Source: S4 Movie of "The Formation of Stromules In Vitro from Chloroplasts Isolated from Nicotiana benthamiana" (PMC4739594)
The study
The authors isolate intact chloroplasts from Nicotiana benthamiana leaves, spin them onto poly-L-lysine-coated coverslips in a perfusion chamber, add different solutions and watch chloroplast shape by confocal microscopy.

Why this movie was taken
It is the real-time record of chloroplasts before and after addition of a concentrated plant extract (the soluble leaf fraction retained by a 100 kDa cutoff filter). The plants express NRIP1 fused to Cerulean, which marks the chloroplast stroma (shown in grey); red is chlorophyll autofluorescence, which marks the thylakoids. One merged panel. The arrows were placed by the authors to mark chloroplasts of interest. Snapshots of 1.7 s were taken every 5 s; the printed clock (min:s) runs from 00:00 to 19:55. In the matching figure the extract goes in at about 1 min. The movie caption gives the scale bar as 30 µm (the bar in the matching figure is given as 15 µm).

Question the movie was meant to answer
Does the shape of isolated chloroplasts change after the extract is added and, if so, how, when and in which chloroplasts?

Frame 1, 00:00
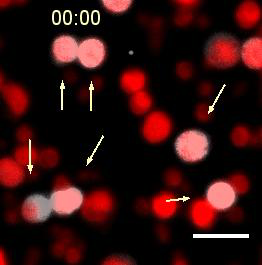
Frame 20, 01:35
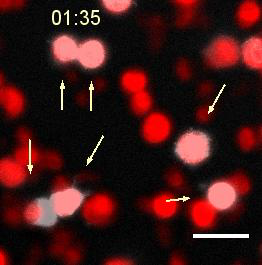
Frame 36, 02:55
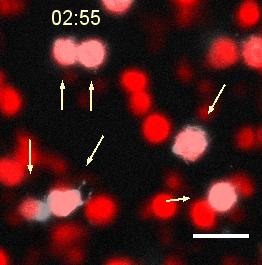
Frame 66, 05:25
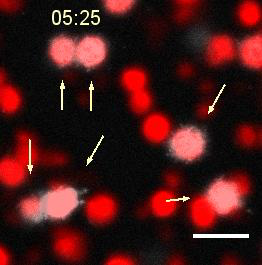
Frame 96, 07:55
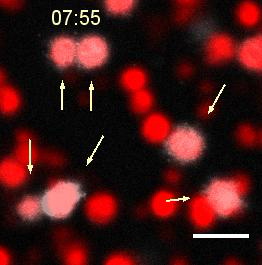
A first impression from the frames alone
A chloroplast-sized stromal compartment seems to change partner from one plastid to its neighbour. Seen: at 00:00 a round, chlorophyll-free stromal body appears to belong to the small plastid, whose thylakoids sit in a corner of it. It swings to the underside by 01:40-02:15 and narrows by 02:50. By 07:55 the stroma remaining here is a crescent on the two-lobed plastid, with a dark gap on the small plastid's side. The small plastid's chlorophyll, mostly bare of stroma at first, becomes overlaid by stroma by about 02:55. Inference: (a) stroma flows back over the thylakoids of the small plastid while the larger plastid grows its own bulge; (b) a free stromal vesicle lay between them; (c) stroma or membrane passes between envelopes; or (d) both plastids roll. Option (c) would be remarkable but is the least supported. The timing, starting as the extract arrives, makes this more than a static overlap.

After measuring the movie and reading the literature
A plastid's stroma bulge shrinks beside its neighbour
In one pair of isolated chloroplasts, a chlorophyll-free bulge that seems to pass to the neighbour is more simply read as one plastid's own bulge turning and becoming hidden or smaller while the larger plastid shows its own rim, and this movie cannot test transfer.

What cannot be tested comes first: this is one pair, in one plane, with about half of its stromal signal clipped. Conservation of Cerulean and separateness of envelopes are therefore unknown.

Before the extract arrives the small plastid is lopsided. Its thylakoids sit at one side of a round stroma-filled outline, and the chlorophyll-free body is the other side. At 01:10 the body starts to swing under the larger plastid. It stays joined to the small plastid until about 02:35; its exposed area then falls from 305 px (02:40) to 43 px (04:35). During most of this fall, brightness of 18 unlabelled plastids is flat, so field-wide focus does not explain it. Focus does change during the earlier swing.

A change of partner is not resolved. The small plastid's chlorophyll carried stromal signal from the start, and the increase claimed by 02:55 disappears when the extract's glow is subtracted. The real rise comes at 03:45-04:35, as the bulge vanishes, as expected if stroma respreads or the plastid rolls. A thin rim is on the large plastid while the bulge is still on the small one, and the large plastid's chlorophyll patch spreads left across the site.

Other movies help only partly. With heat-inactivated extract, 5 of 5 measured plastids lose exposed stroma after addition, four of them within about 20 s, while 22 unlabelled plastids stay steady. Loss thus needs neither active extract nor a neighbour. One of five (C) clearly grows a large crescent later; A and E do so partly, and late chlorophyll dimming confounds the others. Against general shrinkage, the half-bare plastid in the apyrase movie first enlarged its bulge from 101 to 175 px, two others there enlarged, and the isolated plastid in this movie did not shrink. The apyrase plastid kept its bulge with its own thylakoids. Partner change appears in 0 of 3 other movies.

The paper prints the pair in Fig 3 and half-bare plastids in Fig 4 without describing them. A review reports no stromal protein exchange between independent plastids in cells; balloon-like, stroma-rich chloroplasts are known from envelope stress.

I infer two separate plastids, with turning, shrinkage and overlap in unknown proportions (0.82). Osmotic compaction is untested. Transfer is about 0.05. Unsaturated z-stacks with one plastid photoconverted would decide. This is an ordinary event that looked remarkable in projection.

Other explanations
1. Rolling or height change of either plastid with constant volume (within the 0.82; about 0.37 as main cause): fits the swing, the focus change at f15-21, the leftward large plastid and a plastid washed away in S5 at f14-15; field-wide focus alone does not explain f33-51, but local rolling could. 2. Free stromal vesicle between them, about 0.1: against it the common outline and continuous edge with the small plastid at f1-32, but an envelope is not visible. 3. Stroma or envelope passing to the large plastid, about 0.05: fits the end picture; no handover is resolved, and 1 clear isolated S5 plastid (C) grows a crescent without a donor. Clipping prevents exclusion. 4. Display artefact, about 0.03 for the whole event; it does account for the claimed 02:55 overlay (extract background).

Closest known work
Nearest: PMC4739594 (opened), the source: same pair in Fig 3 and same type of half-bare plastids in Fig 4; no discussion of their change. PMC4719081 (opened, passages): review; photoconvertible stromal protein showed no exchange between independent plastids, and fusion was seen only when artificially initiated or in senescent/diseased tissue; the issue is called controversial. It concerns living cells. PMC4848304 (opened, passages): balloon-like chloroplasts with enlarged stroma as envelope/hypotonic damage in Arabidopsis; similar shape, no extract or neighbour. PMC8107281 (opened, passages): isolated chloroplasts can look well shaped when broken. PMC5098225 (search opening only): dynamic thylakoid-free protrusions. Left as new: only the undescribed time course, in 1 pair here and 5 S5 plastids.

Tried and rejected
Integrated Cerulean: rejected for clipping. First kymograph: line too low, replaced in a check. First S5/S6 areas: masks misplaced, redone in a check. S6 half-bare tracker in a check wandered; replaced by a hand-placed mask, which showed growth first, against general shrinkage. S6 shrinkage after f41 rejected as evidence because unlabelled plastids defocus (area 0.72 at f51, 0.35 at f101). My earlier statement that all S5 crescents regrow was narrowed after the focus control. Left-side total stroma fall, 83,600 to 60,500, is not read as loss because its boundary moves. Searches in checks gave no closer paper.

